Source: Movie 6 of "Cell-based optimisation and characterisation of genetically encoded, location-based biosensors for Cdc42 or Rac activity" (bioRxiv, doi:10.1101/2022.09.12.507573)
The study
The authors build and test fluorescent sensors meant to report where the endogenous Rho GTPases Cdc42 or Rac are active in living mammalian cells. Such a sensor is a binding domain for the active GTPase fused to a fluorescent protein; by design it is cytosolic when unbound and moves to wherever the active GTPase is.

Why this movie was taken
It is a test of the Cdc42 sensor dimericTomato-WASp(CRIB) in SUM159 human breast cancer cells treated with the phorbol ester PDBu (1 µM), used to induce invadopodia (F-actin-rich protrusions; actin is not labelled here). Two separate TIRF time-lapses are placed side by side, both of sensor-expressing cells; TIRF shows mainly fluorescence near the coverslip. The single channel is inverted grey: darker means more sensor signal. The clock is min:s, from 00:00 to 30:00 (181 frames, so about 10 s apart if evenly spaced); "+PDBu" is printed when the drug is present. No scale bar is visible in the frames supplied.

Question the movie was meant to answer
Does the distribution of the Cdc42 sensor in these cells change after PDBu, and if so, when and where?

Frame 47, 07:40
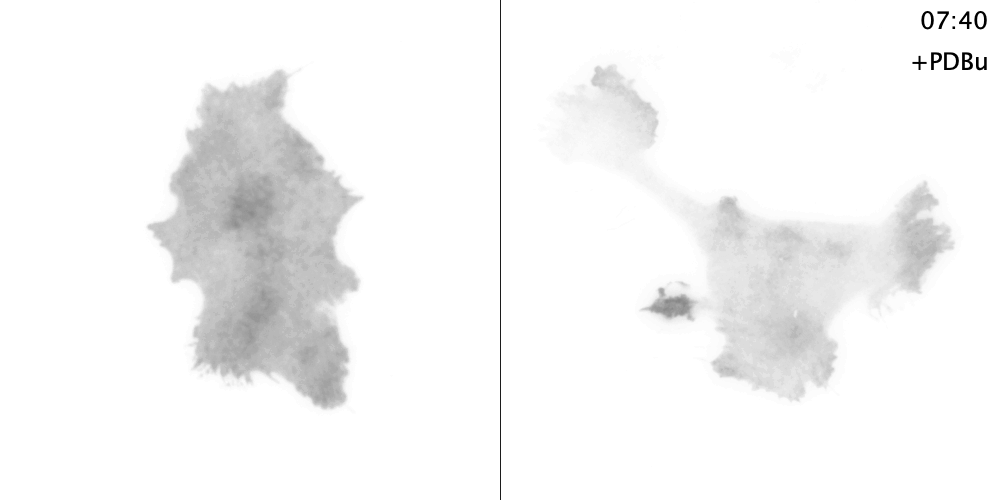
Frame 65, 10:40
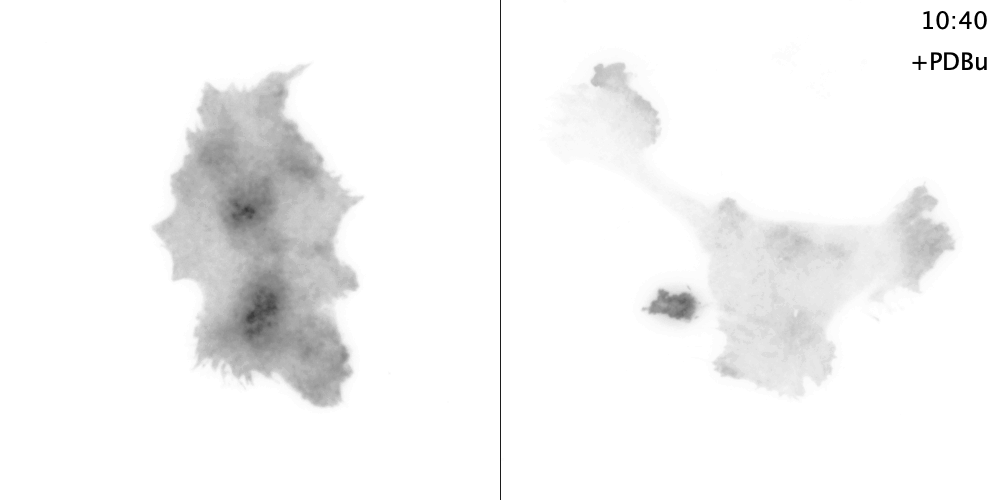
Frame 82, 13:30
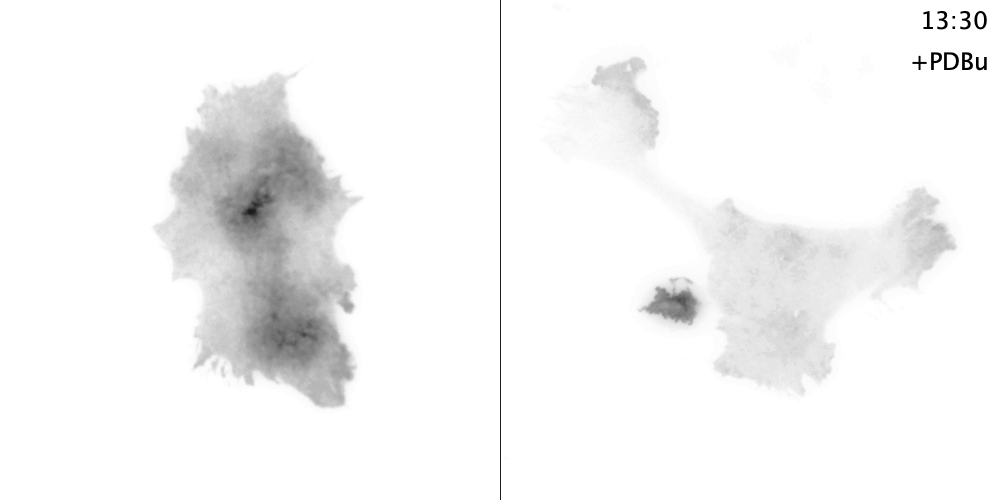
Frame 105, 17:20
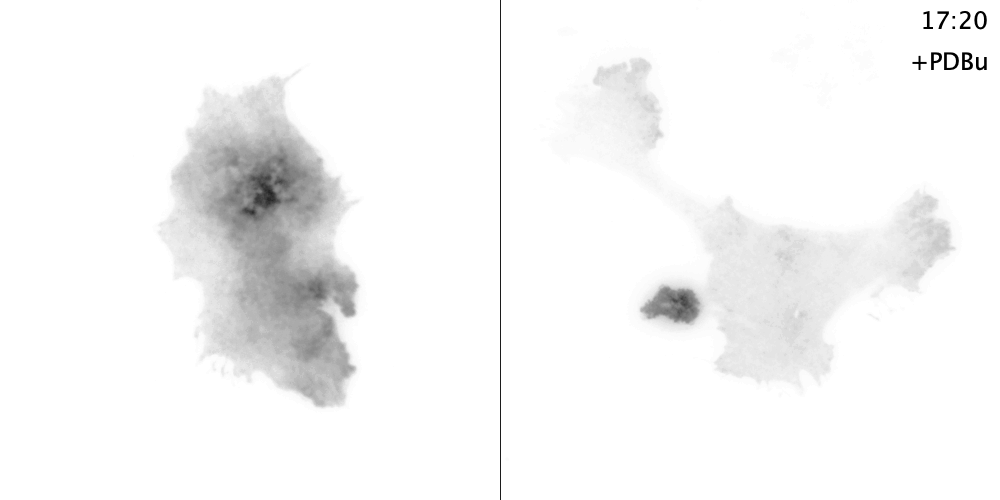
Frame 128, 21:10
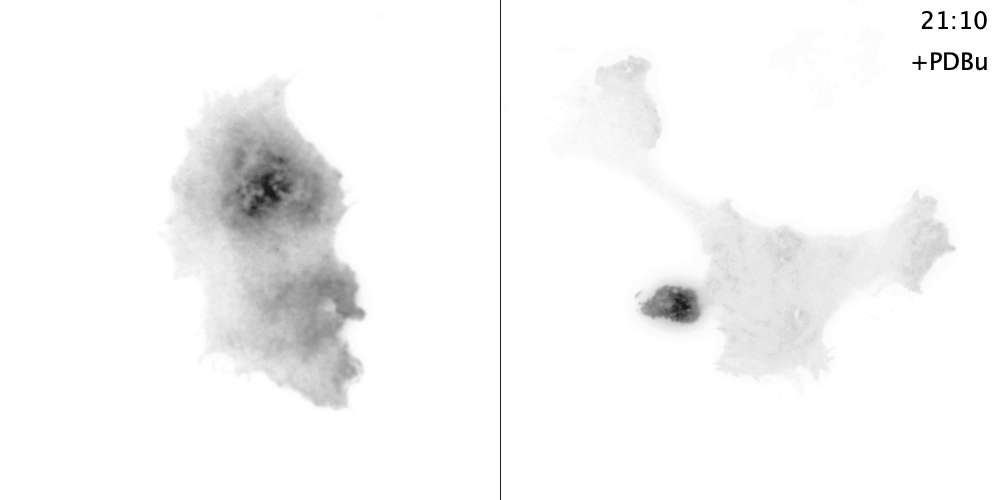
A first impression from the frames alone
Several candidate Cdc42-sensor domains are reduced to one dominant site, as in a winner-takes-all polarity circuit. Seen: by frames 57 to 67 the cell has four dense domains (centre, lower half, two shoulders), and two of them gain grains. One shoulder fades, the other joins the central halo, and the lower site shifts toward the cell corner and loses its grains by about frames 93 to 98, while the centre keeps intensifying. Established: in yeast, Cdc42 patches compete for shared activators until one wins. Inference: PDBu may create several patches that compete for a limiting GEF, scaffold or actin regulator. The late second site (frames 165 to 181), which grows along with the core, suggests that competition is later relieved or acts only weakly at short range.

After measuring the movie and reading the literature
Active-Cdc42 patches thin out; competition unproven
After phorbol ester, one breast cancer cell formed several patches of Cdc42-sensor signal and ended with one main cluster; the second patch drifted sideways before fading slowly, and whether the patches compete could not be settled, since in one of three sensor cells the three main patches instead grew side by side.

The tests that would settle this, unsaturated images with a membrane marker and removal of one site, cannot be run here. What follows rests on three sensor cells and one control movie.

A sensor for active Cdc42 shows where this switch gathers on the underside of breast cancer cells treated with PDBu. The first reader saw several patches reduce to one and proposed a winner-takes-all contest, as in budding yeast.

The patches are real. By frame 67 four domains stand 1.5 to 2.3 times above the cell median; at the start none exceeded 1.25. Centre and lower domain gain grains, the left shoulder fades, the right one joins the central halo, and the centre keeps growing.

The lower domain behaves differently from the description. It was brightest at first. It then moved about 46 pixels towards the right edge, partly by hand-over to a neighbour, while the cell itself moved under 4. The lower zone peaked only at frame 86, stayed about 1.5 times brighter than the rest of the cell until frame 128, and reached background near frame 165. Its grains faded earlier, by about frames 106 to 116.

Is this competition? Evidence against: both zones rose together until frame 86, the early leader lost, the rest of the cell dimmed too, and in Movie 5 three sites brighten together with nearly constant shares. Evidence for: in the second cell one site rises from 38 to 76 per cent of three sites; after frame 86 the upper zone gains 46 to 74 per cent of what the lower zone loses; and central and corner steps are anticorrelated in frames 86 to 128 (r = -0.75, P = 0.006 before, about 0.07 after, correction for 12 tests). Other windows do not show it, but the test barely detects a hand-over that is visible by eye. So reduction to one site is seen in two of three cells and coexistence in one.

The untagged control forms no comparable patches, yet membrane lifting at a losing site remains possible. I favour clusters with individual lifetimes, drift and merging (inference, about 45%), with competition at about 30%.

Supplementary Fig. S5F marks this cell with two arrows at 10 min and one from 15 min; the text mentions only spatially restricted accumulation. Yeast Cdc42 competition is well tested, models permit coexistence, and podosome rosettes move and disassemble. The companion paper on Cdc42 at invadopodia could not be opened. Left as new are the drift and late fading in one cell, of modest interest.

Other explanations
A. Competition for a shared factor (reader), about 30%. For: growth phase then one survivor; late anticorrelation and partial matching of loss by gain; weaker peripheral sites fade in 3 of 3 sensor cells. Against: early leader loses; the loser drifts; the centre was already rising while the lower zone rose; Movie 5 shares stay constant (1 of 3). Saturated or slow competition would permit coexistence.
B. Membrane height or cell thickness, about 15%. For: diffuse halos, whole-cell dimming, footprint 47,253 to about 42,000 px; control region c falls 164 to 66. Against: grains intensify inside halos; control has no peak above 1.61.
C. Drift by actin flow or retraction as the sole cause, about 7%: fits frames 67-92, not the final loss.
D. Bleaching, focus or display scaling as sole cause, about 3%: they cannot shift or select domains; the last 10 frames may include one.

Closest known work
Nearest, same cell: PMC10234108 (opened), with stills of two sites becoming one in S5F of the preprint supplement; left as new are the drift, the late fading and the between-cell difference. Nearest for the idea: PMC4728132 (opened), yeast Cdc42 clusters grow then compete, 1-2 min, shown by slowing exchange; here one mammalian cell, 10-15 min, no perturbation. PMC8116050 (opened): shares of two yeast sites separate competition from coexistence; our shares give both in 3 cells. PMC5916526 (opened): theory, saturation allows coexistence. PMC5765046 (opened): podosome rosettes assemble, move, divide and disassemble; actin label, slower. PMC7480108 and PMC8756770 (openings only): Cdc42 at invadopodia. PMC9794838, the companion ARHGAP17/Cdc42 study, could not be opened. Searches found no invadopodial Cdc42 competition report; weak negative evidence.

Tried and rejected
Lagged correlation maxima lie at window edges, shared rise and fall. Step correlations: four windows, three pairs, low power, signs vary. Per-pixel comparison alone made the central gain look too small, because the upper box is larger; summed values corrected this. My idea that the second cell's winner was simply the densest spot before drug failed: its local maximum was 56-62 against 60-66 elsewhere in frames 1-12. Exact conservation is untestable (clipping, cytosol unseen). Notch ROI contains cell edge and was not used for grains.

